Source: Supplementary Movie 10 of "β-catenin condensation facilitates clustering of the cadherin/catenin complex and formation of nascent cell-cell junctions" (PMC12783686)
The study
The authors ask whether the disordered ends of β-catenin, which can form condensates, influence how the cadherin complex is organised at the cell cortex and how cell-cell junctions form. They use purified proteins, human colorectal cancer HCT116 cells and canine MDCK cells.

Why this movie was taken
It is a fluorescence recovery after photobleaching (FRAP) experiment in live HCT116 cells with β-catenin endogenously tagged with mEGFP (greyscale; brighter means more tagged β-catenin). A single bright β-catenin spot, called a cluster by the authors, at the free membrane (a cell edge not touching a neighbour) is bleached with full laser power at time 0; a yellow box marks the bleached area. Single panel; one frame every 10 s, clock in hours:minutes:seconds, from 30 s before bleaching to about 9 min after. A 'FRAP' label appears beside the clock in the late frame seen. Scale bar 1 µm.

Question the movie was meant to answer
What happens to the fluorescence of the bleached spot over time, compared with the membrane and spots around it?

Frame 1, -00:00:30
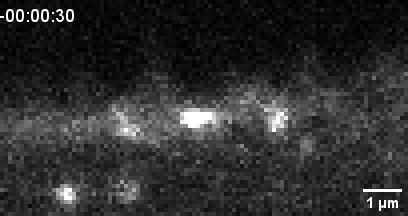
At its free edge, this HCT116 cell holds β-catenin on the plasma membrane without a neighbour to adhere to. There β-catenin normally binds the cadherin tail (chiefly E-cadherin in these epithelial cells) and recruits α-catenin, which links the complex to cortical actin. A separate cytosolic pool is kept small by degradation in most cells, but HCT116 cells carry one normal and one degradation-resistant ΔSer45 allele, and the mutant protein is the more abundant in their cytosol (PMC8752093).

Before bleaching, mEGFP-β-catenin is unevenly distributed along the edge: a faint, ragged band separates the cell from the dark cell-free space, and one intense cluster, just under 1 µm long and saturated at its core, stands out with dimmer clusters on either side. The complex therefore already concentrates locally without a cell contact, although brightness alone cannot tell a condensate from cadherin clustering, a membrane fold or an endocytic patch. Two puncta about 2 µm inside the cell are possibly vesicles carrying internalised or newly made complexes.

Bleaching will destroy the fluorescence of one cluster while leaving its proteins in place, so any return of signal must come from unbleached β-catenin arriving from cytosol, adjacent membrane or vesicles. Quick, full recovery would indicate exchange; little recovery would indicate a stably held pool. The unbleached clusters serve as controls for drift and photofading.

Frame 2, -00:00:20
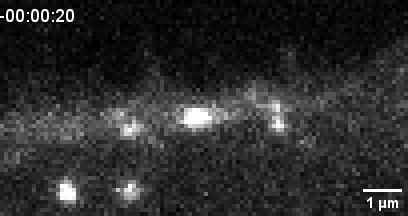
The cell keeps its β-catenin clusters in place over these 10 s. The large cluster stays at the same point on the free edge, slightly shorter and rounder, and both flanking clusters persist beside it with small changes in outline. Diffusion would disperse freely moving membrane proteins from a patch this size within seconds to tens of seconds, so something probably retains the complex here, such as cadherin clustering, links to cortical actin or multivalent β-catenin contacts. A stable outline does not mean stable molecules, because bound β-catenin could be exchanging while the cluster keeps its size; bleaching is meant to test this.

The two inner puncta also barely move, and the dimmer one looks more compact and brighter, perhaps only through a slight focus change. Their stillness argues against active vesicle transport in this interval, but fits docked vesicles or clusters on the cell's lower membrane.

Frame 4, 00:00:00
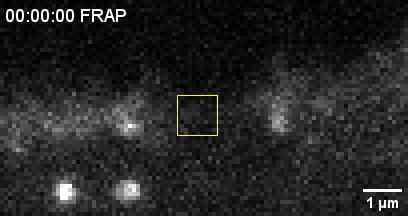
The laser has destroyed the mEGFP signal of the large β-catenin cluster, which was still intense 10 s earlier and is now at cytoplasmic background level inside the box. The protein itself has probably not gone: bleached β-catenin should still occupy its binding sites on cadherin, so new signal will appear only as dark molecules leave and fluorescent ones replace them, or as extra complexes join.

The cell's edge has also lost its β-catenin band on both sides of the box, further toward the right-hand cluster. Laser spread probably explains part of this, and mobile membrane or cytosolic β-catenin passing through the beam may have added to it. Lateral refilling would therefore have to start from beyond the box.

The right-hand cluster has dimmed clearly and the left-hand one slightly, so, contrary to my first note, these neighbours are imperfect controls. The inner puncta stay bright, which argues against general photofading or focus loss.

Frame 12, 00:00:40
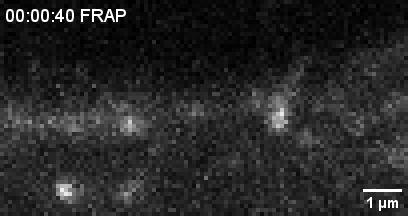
Β-catenin is starting to return to the bleached site. The box area is still dark at 10 s, but a faint, compact patch is there by 20 s and slightly clearer at 40 s, at nearly the old cluster position and far below its original brightness. Cytosolic β-catenin diffuses at about 10-17 µm²/s in HCT116 cells (PMC8752093), so free molecules would cross this distance in well under a second; its release and rebinding, or slower delivery of cadherin-bound complexes, probably limits the rate. The edge on either side shows no clear regain beyond a small rise that the cytoplasm shares. Signal therefore appears first as an isolated spot rather than a front moving in from the unbleached edge, which suggests that the cluster's binding scaffold survived, though weak lateral supply cannot be excluded.

The right-hand cluster flickers and is partly brighter again by 40 s, perhaps regaining what it lost at bleaching, and a thin extension from it into the cell-free space may be a filopodium or membrane fold. Both inner puncta dim together between 30 and 40 s as the cytoplasm brightens slightly; a slight focus change is more likely than simultaneous loss of β-catenin, and it could also affect edge brightness.

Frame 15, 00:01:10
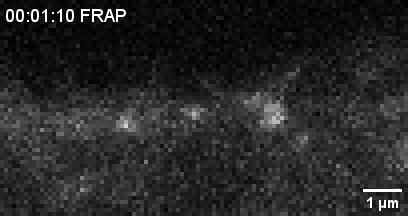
The bleached cluster keeps regaining fluorescent β-catenin at its original site. The faint patch of 40 s sharpens gradually into a compact spot by 70 s, now approaching the left-hand cluster in peak brightness but smaller, and still well below its own pre-bleach level. The adjoining edge has begun to refill too. In absolute terms it stays weak, but both flanks and the spot have each regained roughly a third of the signal they lost. Unbleached β-catenin is thus returning along the whole bleached stretch, roughly in proportion to what each part held before. This fits surviving binding sites, probably clustered cadherin, being reloaded, and gives no sign that the cluster exchanges more slowly than the membrane beside it. Exchange of β-catenin on retained cadherin and arrival of whole complexes would look alike here.

The left-hand cluster shrinks slightly and the right-hand one becomes broader, with a shoulder toward the bleached site, so general brightening does not explain the recovery. No cluster travels into the bleached spot.

The inner puncta fade stepwise, one to a faint trace and the other beyond recognition. With the left edge band also becoming more diffuse, continued focal drift is likely, although vesicles leaving the plane remain possible; drift makes the exact extent of recovery uncertain.

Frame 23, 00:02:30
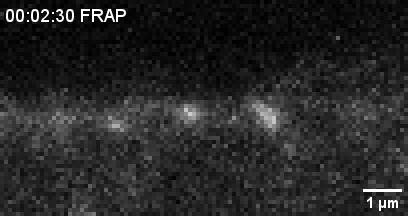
The bleached cluster makes most of its gain in peak brightness early, then levels off. Its spot matches the left-hand cluster by 1:20 and rises little afterwards, while it broadens unevenly. It outshines that neighbour from about 1:50, largely because the neighbour fades. At 2:30 the spot is still well below its own pre-bleach level. The peak's half-time of roughly half a minute is similar to values from other cells, where junctional catenins exchange over tens of seconds (PMC12402239) and junctional E-cadherin recovers with a half-time near 40 s (PMC4728362). The rate therefore fits exchangeable binding, but cannot tell β-catenin turnover from arrival of whole complexes. No neighbouring cluster merges with the spot, and the edge on both sides continues to refill.

Between 1:50 and 2:10 the left-hand cluster fades almost to its edge band, the inner puncta disappear and the cytoplasm brightens; by 2:20 the cluster has partly returned and the cytoplasm has dimmed. Such joint, reversible changes indicate a focus excursion rather than exchange of β-catenin. The bleached spot persists through it, so it probably extends farther in height or lies at another level. An inner punctum, bright at 1:20, is lost in the same excursion.

The right-hand cluster tightens into an oblique bar and its thin extension becomes indistinct, probably through local membrane remodelling. The left-hand cluster creeps about 0.2 µm away from the bleached site.

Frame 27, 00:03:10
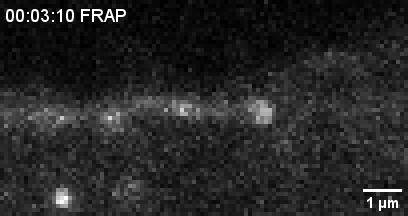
The recovered β-catenin at the bleached site is now spreading along the edge rather than becoming steadily brighter. The compact spot of 2:30 becomes an oblique streak about 1 µm long by 2:40, stays elongated through 3:00, and at 3:10 has a small peak near its old position with a weaker tail. Lateral rearrangement of cadherin complexes, or a membrane fold changing its tilt, could explain this; the lower peak therefore need not mean β-catenin was lost. The surrounding band is more continuous, especially toward the left-hand cluster, so refilling along the membrane remains possible.

The edge clusters also shift together. Both neighbours, and less clearly the bleached site, move about 0.1-0.2 µm in the same direction, while an inner punctum keeps its place. The edge's membrane and cortex are therefore probably sliding relative to the cell interior, carrying the clusters with them. The right-hand cluster changes from a bar to a rounder patch as it moves.

That inner punctum flickers, then is bright at 3:00 and 3:10, while a fainter one reappears beside it. Their return at the same places favours small vertical movements or focus shifts over transport, and cautions against reading single-frame brightness as exchange.

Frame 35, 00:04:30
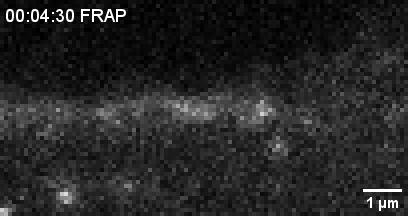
The bleached site now holds a broad, persistent patch of β-catenin instead of the compact spot first rebuilt. The streak that tapered at 3:10 fills in along the edge toward the right-hand cluster, and from 4:00 it stays about 1.3-1.5 µm long, longer than the original cluster. Its peak does not rise, but more membrane carries signal, so total β-catenin within the bleached area has still increased, reaching by 4:20 a little over 40% of its displayed pre-bleach level. The patch therefore regains signal in two ways: a quick return at the spot, then a slower filling of the edge beside it. By 4:30 it rivals the right-hand cluster, partly because that neighbour has become dimmer and more diffuse. A weaker gap still separates them, so they have not visibly fused, though lateral exchange of cadherin complexes is possible.

The right-hand cluster changes from bar to compact spot to curved patch, suggesting local membrane or cortical actin remodelling. A faint punctum, about 1 µm inside it from 3:20, is clearer at 4:30. It may be an endocytic vesicle, but no budding is visible. The main inner punctum fades and returns in place, again fitting small vertical shifts.

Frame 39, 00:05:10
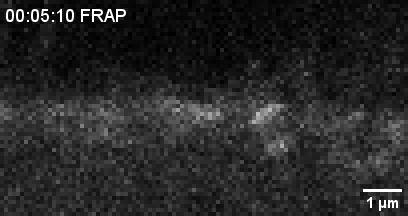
The bleached site keeps its regained β-catenin but gains little more, so exchange may be nearing a plateau, although 40 s is too short to be sure. Its streak sharpens through 4:50 and brightens at the end nearer the left-hand cluster at 5:00. By 5:10 that end has dimmed and the peak lies at the opposite end. This shifting within a domain about 1.5-1.8 µm long fits cadherin complexes rearranging on a moving membrane, or parts of a tilted edge passing through focus, better than steady binding at one fixed point.

The right-hand cluster tightens, then becomes an oblique bar again, still separated from the bleached site by a gap. The left-hand cluster holds until 5:00, then blurs into a diffuse band reaching deeper into the cell. The cytoplasm brightens at the same moment, so a brief focus shift is the likelier cause than dispersal of its β-catenin.

The inner puncta fade out by 5:00, while the punctum beneath the right-hand cluster persists with a changing outline. The structures probably lie at different heights, so the same focus shift need not affect them equally; local movement or vesicle departure remains possible. Persistence of that punctum fits an endocytic vesicle or a membrane fold, with no budding visible.

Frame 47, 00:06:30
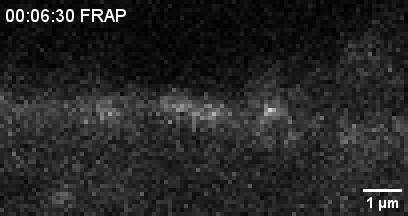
The bleached site keeps its regained β-catenin without a clear further gain, which strengthens the case for a plateau. Its streak, mostly about 1.3-1.7 µm long, contracts toward the end nearer the right-hand cluster at 5:50, then re-extends and shows two weak peaks by 6:30. The contraction coincides with a slightly brighter cytoplasm and a blurred left-hand cluster, so focus probably contributes to it; movement of cadherin complexes and the membrane carrying them may do the rest. The site has not rebuilt the original compact, intense cluster, though dark bleached molecules still held there could hide part of it.

The left-hand cluster alternates between a diffuse patch and a weak spot, and is a spot again at 6:30. Its β-catenin has therefore not simply dispersed, as expected if membrane tilt or focus causes the blurring.

Beneath the right-hand cluster, the punctum opens into an arc that makes a loop nearly 1 µm across with the cluster around 5:50-6:00. It condenses into its brightest compact spot at 6:10, is an arc again at 6:20 and is almost gone by 6:30. Similar arcs and patches come and go farther along the same side. Such rapid reshaping suggests membrane folds or cups more than the small endocytic vesicle I proposed; no pinching off is visible. A faint punctum about 2 µm inside the cell at 6:30 may be one of the inner puncta returning.

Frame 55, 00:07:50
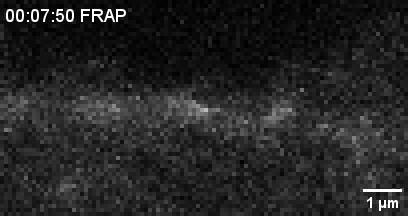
The bleached site still holds its returned β-catenin with no net gain, so the plateau now spans more than two minutes. Its signal in fact drifts slightly down, as does the unbleached edge, so photofading or focus could be hiding a small continuing gain. Bound β-catenin may also still be exchanging, because balanced arrival and loss would look the same.

The main change is one of shape. From 6:40 the streak lengthens to about 1.7-2 µm, its end nearer the right-hand cluster slanting into the cell, and the two peaks of 6:30 join in a continuous oblique streak by 7:00. It blurs at 7:10 and draws into a shorter, brighter patch by 7:40. This again suggests complexes carried on a moving or tilting membrane rather than fresh recruitment.

From 7:20, a weak β-catenin band dips slightly into the cell and nearly bridges the gap to the right-hand cluster. The edge may be bending inward here, making lateral exchange easier, but the two peaks do not fuse. The right-hand cluster becomes an oblique bar again by 7:00 and later dims, while the left-hand one spreads into a broad patch.

Farther right, a diffuse patch gathers between 7:10 and 7:40, then loosens, possibly through membrane ruffling or a focus shift. The inner punctum is clear at 6:40-7:00, fades, and is faintly visible near its old position at 7:50, which again favours vertical movement over departure.

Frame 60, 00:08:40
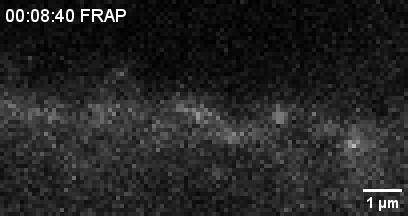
The bleached site keeps its returned β-catenin, but its signal again extends along an edge that bends into the cell, as it did around 7:00. The roughly 1-1.3 µm patch holds its place until 8:20, when weak signal gathers in the dip toward the right-hand cluster. This becomes a distinct second patch at 8:30, and by 8:40 the two form an oblique streak nearly 2 µm long. The peak at the original site falls as the streak lengthens and the cytoplasm brightens at 8:30-8:40. More of the bent edge coming into focus therefore explains the second patch most simply, although spreading of cadherin complexes along the membrane could contribute. It is no evidence of renewed recovery, and the plateau still stands.

The right-hand cluster shrinks from a bar to a small spot and remains separate from the streak. Farther right, the diffuse patch tightens into a compact bright spot by 8:30 and keeps it at 8:40. Such a fast change, in the same shifted frames, suggests membrane folding or a change of focal level more than assembly of a stable cluster.

The left-hand cluster becomes more diffuse, with a faint projection outward beside it, possibly a small ruffle. The inner punctum is lost after 8:20, again together with the cytoplasmic brightening.

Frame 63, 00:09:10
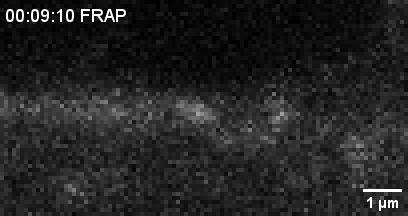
The bleached site shows its returned β-catenin once more as a compact patch, about 1 µm long, at the original cluster position. The 2 µm streak of 8:40 breaks up by 8:50: the end at the original site brightens while the patch in the dip fades to a weak band and the cytoplasm dims again. That second patch was therefore transient, which fits membrane moving through focus better than new cluster growth. Because signal settles repeatedly at one place, something probably still anchors complexes there, such as cortical actin or clustered cadherin.

About 9 min after bleaching, the spot's peak is at most about 40% of its pre-bleach value. The two unbleached neighbours, however, have also fallen to some 35-40% of theirs, while the weaker unbleached edge band has lost less, and the bleached site is now the brightest of the three. Recovery is therefore substantial, and how incomplete it is depends on the reference chosen; focus shifts and dark retained molecules also prevent a firm immobile fraction.

The right-hand cluster persists, broadening by 9:10 with a weak tail into the dip. The spot farther right loosens by 9:00, so its gathering did not produce a stable cluster. The left-hand edge becomes a more continuous band as its projection fades. A punctum reappears about 2 µm inside the cell, again consistent with vertical movement.

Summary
At this HCT116 cell's free edge, β-catenin gathers in clusters without a neighbouring cell. From other work, it normally binds cadherin tails and links them through α-catenin to cortical actin. Before bleaching (-0:30 to -0:10), one compact cluster, saturated at its core, outshone its neighbours and stayed in place. Bleaching at 0:00 removed its fluorescence and that of the adjoining edge, and dimmed the neighbours. β-Catenin signal reappeared as a faint spot at nearly the same place by 0:20, and most of its peak recovery was over by about 1:20. The flanking edge refilled from about 1:00. The spot then broadened, reaching about 1.3-1.5 µm by 4:00-4:30. From about 4:30 it gained no more, while the patch stretched to nearly 2 µm around 6:40-7:20 and 8:40 and drew back each time. No neighbouring cluster visibly fused with it. The simplest reading is that unbleached β-catenin, alone or within cadherin complexes, replaced or joined bleached molecules on a surviving scaffold, while membrane movement and focus shifts reshaped its image. A lasting scaffold is inferred, not seen.

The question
Fluorescence returns to the bleached site, but only partially in absolute terms. The spot's peak regains about 40% of its displayed pre-bleach value, with a half-time near 30 s; the average over the bleached 1 µm square rises more slowly, to a little over 40% at about 4:20. Because the original core was saturated, both percentages are upper limits. The bleached flanking membrane regains about a third of its loss by 1:10, the same share as the spot, so the cluster does not visibly recover more slowly than the membrane beside it. The unbleached neighbours lost a quarter to a third of their signal at bleaching and ended at 35-40% of their starting peaks, so general brightening cannot explain recovery, and the absolute figure may understate it. By 9:10 the bleached site is the brightest of the three. The movie therefore answers partly: a substantial share of β-catenin is replaced within minutes, but saturation, focus excursions, shape changes and fading prevent a reliable mobile fraction. Fading could also make slow continuing recovery look like a plateau. The source and condensate nature remain unresolved.

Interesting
1. Signal returns as an isolated spot at nearly the original position (0:20-1:20) and is compact there again at 9:10. Cadherin or cortical actin may preserve a docking site. In the study's companion movie of a cell-cell contact, the bleached area refills only weakly and forms no lasting compact spot by 6:30, but this is one example of each. The rate is close to reported junctional turnover of catenins (PMC12402239) and E-cadherin (PMC4728362), so it cannot separate them. Confidence is moderate. Dual-colour FRAP of E-cadherin and β-catenin, with and without latrunculin, would separate β-catenin exchange from whole-complex arrival.

2. The edge clusters move relative to the cell interior: between about 1:00 and 3:40 the left-hand and right-hand clusters shift some 0.4-0.5 µm in the same direction while an inner punctum stays in place, and the right-hand one later returns. Cortical or membrane flow is likely. Much of the stretching and blurring instead coincides with frames in which the cytoplasm brightens and puncta fade (around 2:00, 5:10, 5:50 and 8:30), which points to focus. Fast three-dimensional imaging with membrane and actin markers, plus mock-bleached clusters, would separate them.

3. A punctum beneath the right-hand cluster opens into a loop near 5:50-6:00, condenses at 6:10 and is nearly gone by 6:30. It could be a membrane fold, an endocytic structure or a ventral cluster. Confidence is low, as no budding is visible. Clathrin and Rab5 markers, surface-labelled E-cadherin and dynamin inhibition could distinguish them.

